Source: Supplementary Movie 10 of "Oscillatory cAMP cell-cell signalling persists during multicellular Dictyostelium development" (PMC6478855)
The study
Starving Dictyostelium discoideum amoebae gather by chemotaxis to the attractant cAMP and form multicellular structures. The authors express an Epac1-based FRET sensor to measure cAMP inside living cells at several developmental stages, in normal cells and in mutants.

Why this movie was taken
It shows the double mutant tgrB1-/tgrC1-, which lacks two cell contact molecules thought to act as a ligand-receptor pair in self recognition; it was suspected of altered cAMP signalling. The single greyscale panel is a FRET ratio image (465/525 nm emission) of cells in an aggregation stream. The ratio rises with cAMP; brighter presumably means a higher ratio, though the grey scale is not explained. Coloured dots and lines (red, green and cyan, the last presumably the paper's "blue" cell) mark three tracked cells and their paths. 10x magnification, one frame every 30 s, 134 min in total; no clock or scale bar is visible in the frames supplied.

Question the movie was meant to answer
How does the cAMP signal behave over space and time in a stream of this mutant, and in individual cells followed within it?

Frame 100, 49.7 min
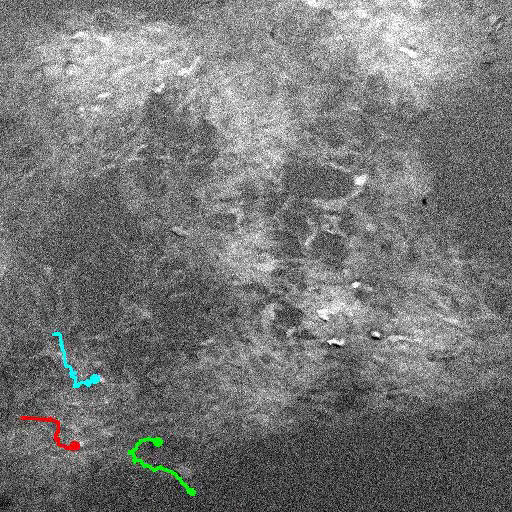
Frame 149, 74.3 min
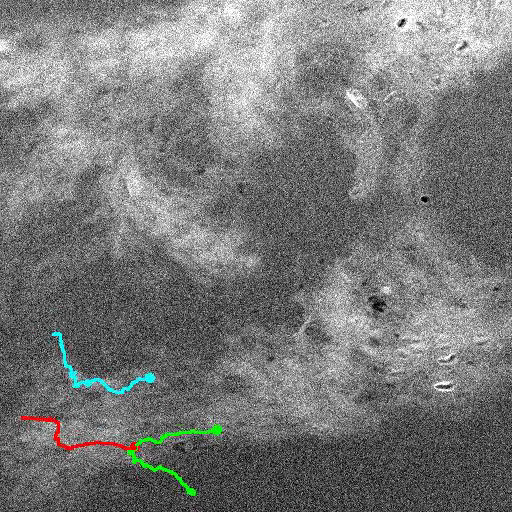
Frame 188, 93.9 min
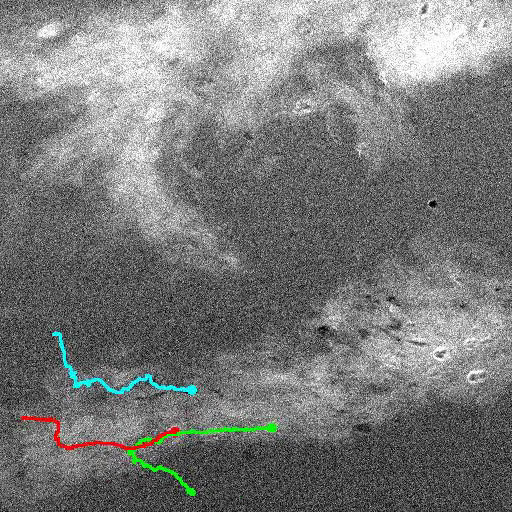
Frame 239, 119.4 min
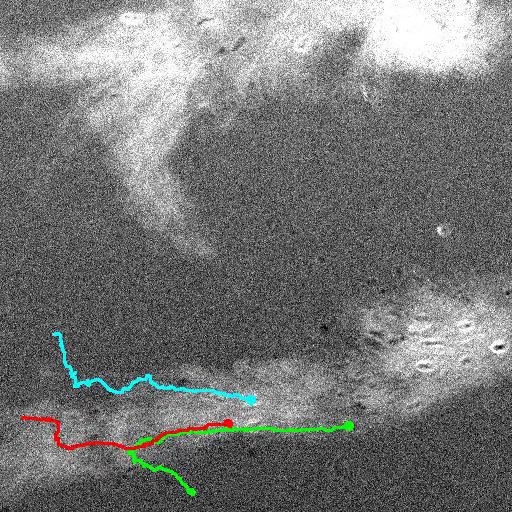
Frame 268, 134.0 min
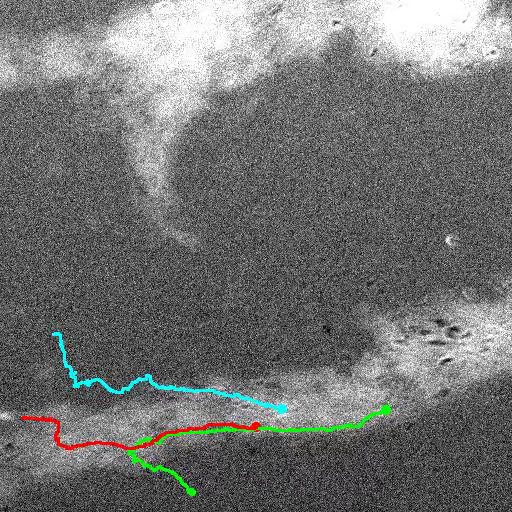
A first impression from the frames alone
A long-stationary lone body starts moving and changes from dark to bright-rimmed. Seen: one small body is dark and almost fixed in the sampled frames up to about 90 min, while the layer around it clears. From about 95 to 100 min it drifts toward the lower cluster. It gains a bright rim between about 107 and 114 min and remains bright-rimmed in every later sampled frame through 134 min. The dark body left at the cluster's inner edge hardly moves over the same time, so stage drift does not explain it. Inference: a quiescent or late-developing cell may have become responsive, with a lasting cAMP rise and chemotaxis starting together. Unlike stream cells, it is not seen returning to dark, although sampling is sparse. A loose cell lifting out of focus is a real alternative.

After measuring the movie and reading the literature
Lone cell's dark-to-bright switch remains unexplained
One small body left behind by gathering mutant amoebae sat still and dark for over 80 minutes, then crept about 60 micrometres and slowly turned bright, but no pulsing was detected in it and the movie cannot tell a cell signal from an optical or other colour change.

What caused this switch cannot be tested here: that needs the two raw colour channels and a focus series, and only the ratio is supplied. What follows concerns one body in one movie.

In this mutant stream, a small body remains on ground the other cells have left. Tracked through all 268 frames, it hardly moves for about 85 minutes (under 0.1 um/min) and is dark. It then creeps towards the lower cluster at 1-2 um/min with a pause at about 116-127 minutes. Its centre turns from dark to bright between about 105 and 117 minutes and stays bright. A second dark body at the cluster's edge does not move, so the stage did not drift. The observation is real, but movement starts about 20 minutes before the centre brightens, and a faint bright rim was there long before.

Is it cAMP? No 5-minute pulse was found in the body before or after. The test finds pulses in the lower cluster, but misses them at some stream spots (0 of 3 windows at one), and the clipped dark core could hide weak pulses. Early on, one nearby cell went bright and dark while the lone body stayed dark.

Optics can mislead. Refocusing turned 2 of 3 measured bodies inside out in a single frame: a round body in this movie (frame 64) and a lone body in Movie 8 (frame 169). A simulation with constant ratio and slightly different focus for the two colours reproduces this. So a bright isolated body is not by itself evidence of high cAMP.

Other results speak against a purely optical account. The third body, the lone one, kept its dark core at frame 64; 6 of 9 Movie 8 tracks spanning the refocus kept their sign; no refocus occurs at the switch; and the final body has no dark halo. A simple model prefers a changing ratio for it, yet prefers height in 2 of 2 known refocus events. The fits are poor and reach the limits of the grid, so this is only a lean.

I judge an optical or non-signalling change of a left-behind cell most likely (about 60%), late activation by cAMP about 20%, the rest other causes. No repeat was established in four other movies, three of them only sampled. The paper shows the body unmarked in Fig. 6a and plots only stream cells. Cells that stay out of aggregates, alive and able to aggregate later, are known; what is added is one unexplained time course.

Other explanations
A. Late activation, with a lasting cAMP rise and chemotaxis: ~20%. For: motion roughly towards the cluster; final ratio ~1.14 is at the top of the plotted cells; ratio-change model fits better; early shape changes look like a cell. Against: motion precedes brightening by ~20 min; speed <=2.3 um/min with a ~10 min pause; no rhythm detected. cAMP itself untested.
B. Purely optical lift through focus: ~25%. For: 2 of 3 bodies invert on refocus. Against: the lone body's core did not; 6 of 9 Movie 8 tracks kept their sign; no halo; model comparison.
C. Dying cell or altered sensor, moved passively: ~35%. For: stayed dark in fr 2-47 while 1 nearby cell went bright and dark (hand-placed positions, no rhythm test); one-way change. Against: late onset of motion; its clipped dark core could hide pulses; no direct evidence.
D. Floating debris, liquid-film movement or other: ~20%. For: slow, stop-start drift. Against: early elongated, changing shape. Untested.
Excluded: stage drift (1 fixed body); noise.

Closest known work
Nearest opened: PMC4184345: up to 15% of starving cells do not aggregate; they are alive, motile and have not stably lost the ability to aggregate. Same: lone cells outside aggregates. Differs: no cAMP measurement, wild type. Left as new: only the filmed time course of one body's ratio and movement, cause unknown. PMC6478855 (source, opened in passages): plots in-stream cells only. PMC5954143 (opened): axial chromatic shift between colours; supports the optical mechanism in general, measured at high NA and not for ratios at 10x. Abstracts only: PMC7081983 (loners from a stochastic signal-based decision), PMC6345914 (cAMP oscillations fading to steady state at the slug stage). Five searches in all found no report of such a switch.

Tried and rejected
Stage drift: rejected. Global refocus at the switch: no step at frames 205-240, though the method finds frame 64. Pixel noise as a stand-in for raw brightness: uninformative, as dark-core noise is clipped and later noise equals ground. Pure passage through focus: fits worse than a ratio change with a test that picked height in 2 of 2 known refocus events, but fits are poor and grid-limited, so it is not excluded. Search for other stragglers: 1 track in the main movie (the body itself), 22 in Movie 8, none established as comparable. Not possible: separate 465 and 525 nm traces.

